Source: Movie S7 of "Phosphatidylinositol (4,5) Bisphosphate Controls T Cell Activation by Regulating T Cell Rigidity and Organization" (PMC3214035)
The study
The authors change the level and location of the membrane lipid PIP2 in primary mouse T cells, mainly by overexpressing isoforms of the PIP2-generating enzyme PIP5K, and test what this does to T cell activation by antigen-presenting cells (APCs).

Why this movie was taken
It is an example of T cells overexpressing the isoform PIP5K γ87 (not fluorescent) together with the T cell receptor sensor TCRζ-GFP. In vitro primed 5C.C7 T cells meet CH27 B cell lymphoma APCs with 10 µM MCC agonist peptide at 37°C. Two T cells, one above and one below, interact with the same APC at the image centre. The general legend describes DIC (grey) on top and, below it, a top-down maximum projection of TCRζ-GFP in rainbow false colour (blue low, red high); the first and last frames supplied appear to show only the grey DIC view, so it is unsure whether the fluorescence panel is in this file. Frames are 20 s apart, played at 2 per second. No scale is given.

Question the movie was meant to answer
What shape do these T cells take as they contact the APC, and, if fluorescence is shown, where is the receptor signal?

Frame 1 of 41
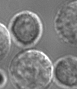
These T cells are primed and ready to read antigen, but in this frame none has visibly committed to a coupled interface. The likely partners are CH27 B lymphoma cells, which display MCC peptide on MHC class II, and smaller 5C.C7 T cells, whose receptor recognises that complex. The large, coarsely textured cell is probably an APC, and the smaller, smooth-edged round cells next to it are probably T cells, though DIC contrast alone cannot prove identity.

In T cells generally, receptor engagement triggers signalling and actin polymerisation, so the cell spreads and flattens against the APC, while receptors gather at the interface. PIP2 sits at the crossroads: it is the substrate of PLCγ and PI3K, and it helps anchor the actin cortex to the membrane through proteins such as ERM family members. Overexpressing PIP5Kγ87 should raise PIP2, and the experiment asks how that affects the T cell's shape and receptor placement.

For now, the upper round cell keeps a smooth, nearly spherical outline and lies very close to the large cell without flattening against it. T cells that have not yet met an APC are often polarised instead, with an actin-rich leading edge and an ezrin- and moesin-rich uropod (PMC4865508). This cell shows neither, so its roundness may be worth following, although a resting moment would look the same. The other small cell, on the APC's far flank, also touches or nearly touches it while staying rounded. Only DIC is shown, so TCRζ-GFP distribution cannot be read.

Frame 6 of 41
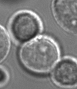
Both T cells now press firmly against the APC, and this last 20 s is when loose contact becomes a coupled interface. The earlier contacts did not hold: within 20 s of the start the large cell sat clear of both neighbours. By frame 3 a large cell, perhaps the same one or another that drifted in, pressed against the upper T cell, but it then slid sideways by about a quarter of its width, and in frames 4 and 5 it barely touched a T cell that was round again. The lower T cell's contact loosened over the same frames.

In the final step the APC shifts again by about a quarter of its width, while the upper T cell stays in place. Their centres come about 15% closer, and the point contact widens into a flat shared face; the rest of the T cell stays round. The lower T cell moves in as well, with the APC edge dented where they meet, although overlap in depth could mimic this. Probably LFA-1 adhesion and receptor signalling are now holding the cells together, though the APC's own drift may have delivered it.

PIP2 helps activate ERM proteins, and active ezrin raises membrane tension in lymphocytes (PMC6515277), so high PIP2 might restrain further spreading; DIC without a control cannot show that. The ruffled membrane at the contact edge could belong to either cell.

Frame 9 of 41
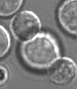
Both T cells now hold the APC in lasting contact. The upper couple has kept its flat face for about a minute since it formed, and the lower T cell, whose contact had been coming and going, stays against the APC throughout. That makes adhesion, probably through LFA-1 and peptide–MHC recognition, likelier than chance collision.

The lower T cell is the more active partner: 20 s into the interval it briefly draws out a corner along the APC edge, then partly rounds up, and by the end its body has shifted closer around the APC's flank. This comes just after firm contact, when 5C.C7 T cells on CH27 APCs generally form a wide but transient actin-supported lamellum (PMC4523204). The corner is probably a small, short-lived version of that, on one side only, and no stable spread lamella follows.

The upper T cell stays rounded and seems to press into the APC, whose edge is now slightly concave there. Deformation therefore looks shared with the APC, although a focus change in the last frame exaggerates the new outlines. Limited spreading would fit a stiff, PIP2-rich cortex, but this movie cannot establish that cause.

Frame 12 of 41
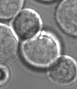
Both T cells keep their grip on the central APC for another minute, so the couples now look stable, and the interfaces are maturing modestly. The lower T cell has stopped probing: the APC edge it had dented becomes a straighter, oblique shared face, as expected when two cortices yield to each other under adhesion. The upper interface also evens out, while small folds or blebs gather at its outer corner; DIC cannot say which cell makes them.

The upper T cell also gains neighbours. One large cell, probably another APC, stays apart until the last 20 s, then shifts abruptly and lies flush along the T cell's flank, while another closes in from behind. The jump is more likely drift than pulling by the T cell, which reaches out no visible process, and this may not yet be a synapse. The first couple survives the crowding, which supports real adhesion. Neither T cell visibly spreads beyond its contact; the bodies stay compact.

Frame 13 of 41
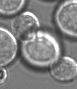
The upper T cell's interface is no longer even: a blunt, rounded lobe, a fraction of the cell's width, now bulges toward the APC where the shared edge was almost straight 20 s ago. If it belongs to the T cell, it is probably a local push of actin-rich membrane, or a bleb where the cortex has briefly let go of the membrane; PIP2-dependent anchoring bears on both. The focal plane also shifted, so the lobe may partly be a deeper section of the same contact, and it needs to persist to count as a shape change.

The neighbours crowding this T cell have not bonded to it: the one behind is separated by a clear gap, and the one along its flank no longer lies flush, which supports drift over synapse formation. Both original couples hold. The lower T cell sits slightly closer against the APC, still compact and without a spread lamella.

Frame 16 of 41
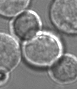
Both couples stay attached through another minute, putting the upper T cell past three minutes of firm contact, and neither T cell lets go or spreads along the APC. The upper T cell's lobe does not persist as a discrete protrusion: it blurs, then gives way to a broad convex edge and finally a nearly straight oblique face. A faint arc remains inside the T cell's outline, so I would now read the lobe mainly as the two cells overlapping across a tilted interface, rather than a bleb or actin push.

The folded or blebbed membrane at the outer corner does persist, perhaps as surplus membrane gathered where the cortices meet, though its owner is still unclear. The lower T cell also ends with a flatter shared face, but changing focus makes progressive tightening uncertain.

The large neighbour behind the upper T cell has closed its gap and now touches it. The T cell shows a pale, angular margin on that flank, possibly a thin membrane fringe, but out-of-focus edge contrast could mimic it, and one frame cannot show a second synapse.

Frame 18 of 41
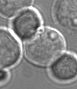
Both T cells keep hold of the APC, and the upper one is now packed into a tight cluster that shapes it from several sides. Its outline turns from round to angular, with straighter sides facing the neighbours behind and along its flank. The flank neighbour closes in over both 20 s steps and ends flush against it, also meeting the APC. Soft cells pressed together would flatten this way, so I would not infer additional synapses.

A focal shift in the last frame exaggerates the angles, but it also resolves the material at the outer corner of the upper contact as a small rounded, vesicle-like body. That favours a bleb over a fold; its owner remains uncertain. The round refractile body in the APC is probably a vacuole or surface bleb brought into focus, since a fainter patch was already there.

The lower T cell keeps its flat face, with a double edge suggesting a tilted interface. Neither T cell extends a lamella around the APC.

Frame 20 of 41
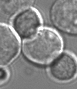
Both couples hold through another 40 s, and the lower one now moves as a unit: the APC's far side and the lower T cell shift together by a small fraction of a cell width, keeping their flat face. Shared movement fits real adhesion, though drift or crowding of the whole cluster could contribute. This T cell is otherwise round, so its flattening remains confined to the contact.

The upper T cell presses a blunt, convex front into the APC, whose margin follows it in a step. The outer-corner body first appears as two small ring-like bodies, and one then lies farther along the interface. They are probably blebs or vesicles, but focus changes cannot separate inward movement from newly resolved membrane.

The flank neighbour merges optically with the APC, then a thin dark line separates them, so my "flush" contact with the APC was probably apposition without bonding. Neither T cell extends a visible lamella.

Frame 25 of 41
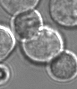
The upper couple draws tighter while the flank neighbour comes away, a useful natural test of which contacts are adhesive. The upper T cell and APC have now kept firm contact for more than six minutes, and over this interval their centres come about 7% closer. Either the shared face is still settling or the T cell rides further over the APC in depth; crowding could have helped push them together. The neighbour stays pressed into the junction for about a minute, then withdraws over the last 40 s, leaving a clear gap beside the APC and no visible tether, which supports crowding rather than a bond.

As the neighbour leaves, the upper T cell's oblique flank bulges into the freed space, so part of its angular shape was probably imposed by packing. Its side against the cell behind stays flat. Its convex front also settles to a shallower, nearly straight face, although a focus change contributes, and the contact does not clearly widen between its corners.

The small ring-like bodies stay near the outer corner and become less distinct, giving no evidence of sustained inward transport. The lower T cell remains round apart from its flat face, whose double edge narrows with focus. Neither T cell spreads a lamella.

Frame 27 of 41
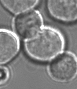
Both couples stay bound while the flank neighbour drifts back into the cluster, so adhesion again looks selective. The neighbour first slides along the upper T cell's flank, then moves inward in the last 20 s, covering the lower part of that flank. A narrow dark gap still separates it from the APC, and no tether is visible. Its earlier withdrawal was therefore temporary, as expected of a loosely packed cell.

The APC and both corners of the upper interface shift slightly away from the neighbour, while the interface keeps about the same width. The upper T cell thus moves its contact with the APC without peeling or spreading. The small ring-like bodies at the outer corner now resolve as a short curved fold, which weakens my case for separate vesicles, though focus has shifted too.

The lower T cell keeps its flat face and round rear. Neither T cell extends a lamella, so their compact shape persists beyond eight and a half minutes of imaging.

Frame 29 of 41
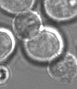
The upper T cell rounds up again while both couples hold, so its angular shape looks largely imposed by packing and focus rather than built by the cell. Its flank is already more curved 20 s into the interval, when the neighbour beside it has barely moved; the neighbour then withdraws, again leaving no visible tether. The side against the cell behind also becomes convex, partly through a focal shift that exposes overlapping edges. The upper interface keeps its corners and approximate width, so the T cell relaxes without releasing the APC.

The lower T cell changes more: its surface turns coarse and its rear margin irregular over both steps, while the upper T cell stays smoother. This could be membrane ruffling or small blebs from a remodelling cortex, but a focal plane nearer its surface could look the same. A dark gap also appears at this contact's outer corner, possibly slight peeling there. Neither T cell extends a lamella around the APC.

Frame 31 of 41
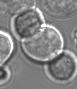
Both couples hold past ten minutes, and the upper T cell may be gaining contact area. The corners of its interface move apart over both 20 s steps, making the shared face roughly a quarter wider by the end. Modest actin-driven spreading or continued adhesion could do this, but focus is moving through the cells and the APC's outline also looks slightly larger, so the gain must persist to count.

The T cell turns angular again, with a flat side against the cell behind and a straighter free flank, although the flank neighbour stays clear. Packing may explain the first but not the second, so its rounding in my last note was probably mostly focal and weak evidence for relaxation.

The lower T cell's surface smooths and its outer-corner gap is no longer evident, which favours focus over ruffling or peeling. Material at the upper interface's outer corner splits into two pieces, again consistent with folds or blebs. Neither T cell shows a lamella wrapping the APC.

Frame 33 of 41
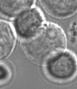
Both couples hold for nearly eleven minutes, but the upper T cell's apparent gain in contact area cannot be confirmed. Its interface keeps a similar width for the first 20 s; a strong focal shift then blurs its inner corner and turns its nearly straight face into a rounded front overlapping the APC. I would therefore withdraw the quarter-width estimate as evidence of spreading.

The flank neighbour returns quickly, closing most of its gap in the first 20 s and then lying against the upper T cell with a straightened side. This second return again fits loose packing, and the T cell sends no visible process toward it.

The lower T cell appears to overlap more of the APC, yet its oblique flat edge remains inside its bright rim, so this is probably a tilted interface rather than engulfment. Small ring-like bodies reappear at the upper outer corner, keeping blebs or vesicles as plausible as folds. Neither T cell extends a lamella.

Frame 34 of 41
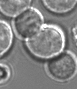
Both couples hold at eleven minutes, and the upper T cell again shows a compact, nearly straight face against the APC. Focus has swung back within 20 s, sharpening the inner corner and removing the rounded front, so that front was probably overlap across a tilted interface rather than a push by the T cell. The contact spans only part of the T cell's width, with no sign of lasting spreading. The small bodies at its outer corner merge into one knot, so membrane still seems to collect there, whichever cell owns it.

The lower T cell now appears indented by the APC's convex margin, whereas its own flat face dominated before. This could be mutual deformation, but a dark band along the contact makes focal shading more likely and keeps slight peeling possible.

The flank neighbour retreats from the APC again without a tether, while the cell behind still flattens the upper T cell's side. Neither T cell extends a lamella.

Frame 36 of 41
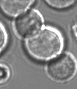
The upper T cell keeps its grip on the APC as its neighbours move independently, now past eleven and a half minutes. The flank neighbour drifts only slightly in the first 20 s, then withdraws quickly, and the T cell neither follows nor trails a tether. The cell behind slides sideways across the T cell's rear, and in the last 20 s their flat boundary becomes stepped, with small lobes on it. These may be folds or blebs released by shear between loosely apposed membranes, though a focal change could expose overlapping edges.

The T cell–APC interface keeps about the same width between its corners, again without measurable spreading. The knot at its outer corner becomes one smaller, compact body, while the inner corner blurs into a pale band, probably tilted overlap.

The APC margin facing the lower T cell becomes uneven and beaded, perhaps local ruffling or blebbing, but it needs to persist. That T cell stays attached and round-backed, with no lamella.

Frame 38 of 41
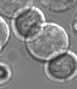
Both couples hold past twelve minutes, and the lower T cell again shows a flat face against the APC, with its rear still round. Its outer corner closes against the APC in the first 20 s, and by the end a straight boundary spans roughly two thirds of its width. That favours a stable, mutually flattened contact over the indentation or peeling I considered earlier. The APC's beaded margin gives way to a smoother pale band, so I would withdraw ruffling there. Focus is moving through the cluster and also enlarges the APC's outline, so I would not read this as new spreading.

The upper T cell keeps its interface corners, but its centre and the APC's part by about a twentieth in the first 20 s, giving back some of their earlier approach. The couple may be relaxing slightly, or overlapping less in depth. The compact body at its outer corner becomes elongated, with a short tail along the contact, which again favours a fold over a separate vesicle. Its lobed boundary with the cell behind straightens, weakening my shear idea. The flank neighbour edges back slightly but stays clear. Neither T cell extends a lamella.

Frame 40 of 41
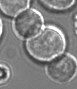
Both couples hold to thirteen minutes, and the upper T cell still grips the APC through one continuous, gently convex face. The pale, doubled boundary narrows to a thin line over both 20 s steps, probably as focus leaves the tilted overlap. Contact width does not grow, so there is still no evidence of spreading. The outer-corner fold loses its tail in the first step and stays as a compact, rounded knot, shifting the balance back toward a bleb or bunched membrane; it remains at the corner rather than moving inward.

The lower T cell's flat edge gives way to a broad, shaded band beside the APC. The APC's own margin remains flattened and slightly stepped there, suggesting mutual deformation, but focal shading cannot be separated from slight loosening.

The flank neighbour withdraws again, fastest in the last 20 s, while neither T cell follows. Both T cells stay compact, with no lamella around the APC.

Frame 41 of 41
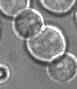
Both T cells finish the movie, at just over thirteen minutes, still coupled to the same APC. The APC's margin facing the lower T cell straightens into a more continuous oblique face, while the T cell's body stays apposed and its rear stays round. This weakens the loosening I considered last time and fits mutual flattening under adhesion, though the remaining shaded band prevents a firm reading.

At the upper interface, the outer-corner knot elongates along the contact, with a small bead beside it. The return of this tail again favours folded or bunched membrane over a free vesicle, but focus can reveal such pieces and its owner is unknown. The contact does not measurably widen.

A large unattached cell moves back toward the cluster but stays clear, while the couples hold.

Overall, these T cells stay compact, flattened only at contacts, without a lasting lamella. A PIP2-stiffened cortex could explain this, but without controls or visible TCRζ-GFP, neither cause nor receptor placement is shown.

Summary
A 5C.C7 T cell reads MCC peptide–MHC on a CH27 B cell through its receptor. In T cells generally, signalling, LFA-1 adhesion and actin polymerisation then flatten the cell against the APC. PIP2 feeds PLCγ and PI3K and helps anchor the actin cortex to the membrane.

At the start, the T cells are round and not coupled. An APC presses on the upper T cell at 40 s, slides, and barely touches it for the next 40 s; the lower T cell also makes and breaks contact. Both couple firmly at about 1 min 40 s, when the upper T cell and APC come about 15% closer, centre to centre, within 20 s. The lower T cell then draws out one brief corner along the APC and rounds up. Both interfaces even out by about 4 min. A transient rounded lobe at the upper contact (4 min) is lost by 5 min and was probably overlap across a tilted interface. The upper couple slowly tightens: its centres come about 14% closer between about 3.5 and 11 min, then part by about 6% after 12 min, with little lasting change in contact width. Deeper overlap could explain part of this. A loosely packed flank neighbour repeatedly approaches and withdraws, while both couples hold to the end.

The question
The movie answers it partly. Both T cells stay compact and mostly round, flattened only where they meet the APC. The upper interface spans roughly two thirds of the cell's width and the lower about half to two thirds, with no lasting lamella wrapping the APC. Frames 27, 34 and 41 show this best; frame 7 shows the brief corner. Focus shifts and tilted interfaces limit measurement of contact area, and thin lamellae could escape DIC. Receptor location is not answered, because no TCRζ-GFP panel is visible; the legend of Movie S15, with the same sensor and isoform, reports delayed central accumulation.

The study's other movies give single-cell comparisons. A T cell without added PIP5K (Movie S12) spreads a skirt about as wide as its body for roughly four frames at coupling, then rounds up. The early minutes are therefore the telling ones, and late roundness is not specific to PIP5Kγ87. The T cell in Movie S15 stretches toward its APC through a broad neck before becoming dome-shaped, so these round cells are not the only shape in this condition. Single couples cannot show that PIP5Kγ87 or PIP2 causes the compact shape. Active ezrin raises membrane tension in lymphocytes (PMC6515277) but softens the cortex in fibroblasts (PMC7013973), so even the mechanical direction needs measuring.

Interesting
First, a small knot of membrane persists at the outer corner of the upper contact, resembling rings, a fold or a compact body (frames 18–41). It could be bunched membrane, or a bleb where cortex anchoring is weak. I am confident it persists, but unsure of its form or owner. Separate membrane dyes for each partner plus an F-actin or ERM reporter would test this.

Second, the large cell behind the upper T cell stays in contact from about 5 min to the end, although the flank neighbour leaves. This may be a second adhesive contact, but it slides along the T cell and narrows by roughly a quarter after about 8 min 40 s, as loosely apposed cells would. Confidence is low for adhesion and lower for a synapse; TCRζ-GFP, calcium imaging and peptide-free APCs would separate them.

Third, the APC's own margin straightens against the lower T cell, clearest in frame 41. A stiff T cell cortex might shift deformation onto the APC, but an APC is also indented by its T cell in the study's representative Movie S1. Confidence is low; micropipette or atomic force stiffness measurements, with control and PIP5Kγ87 T cells, would test it.

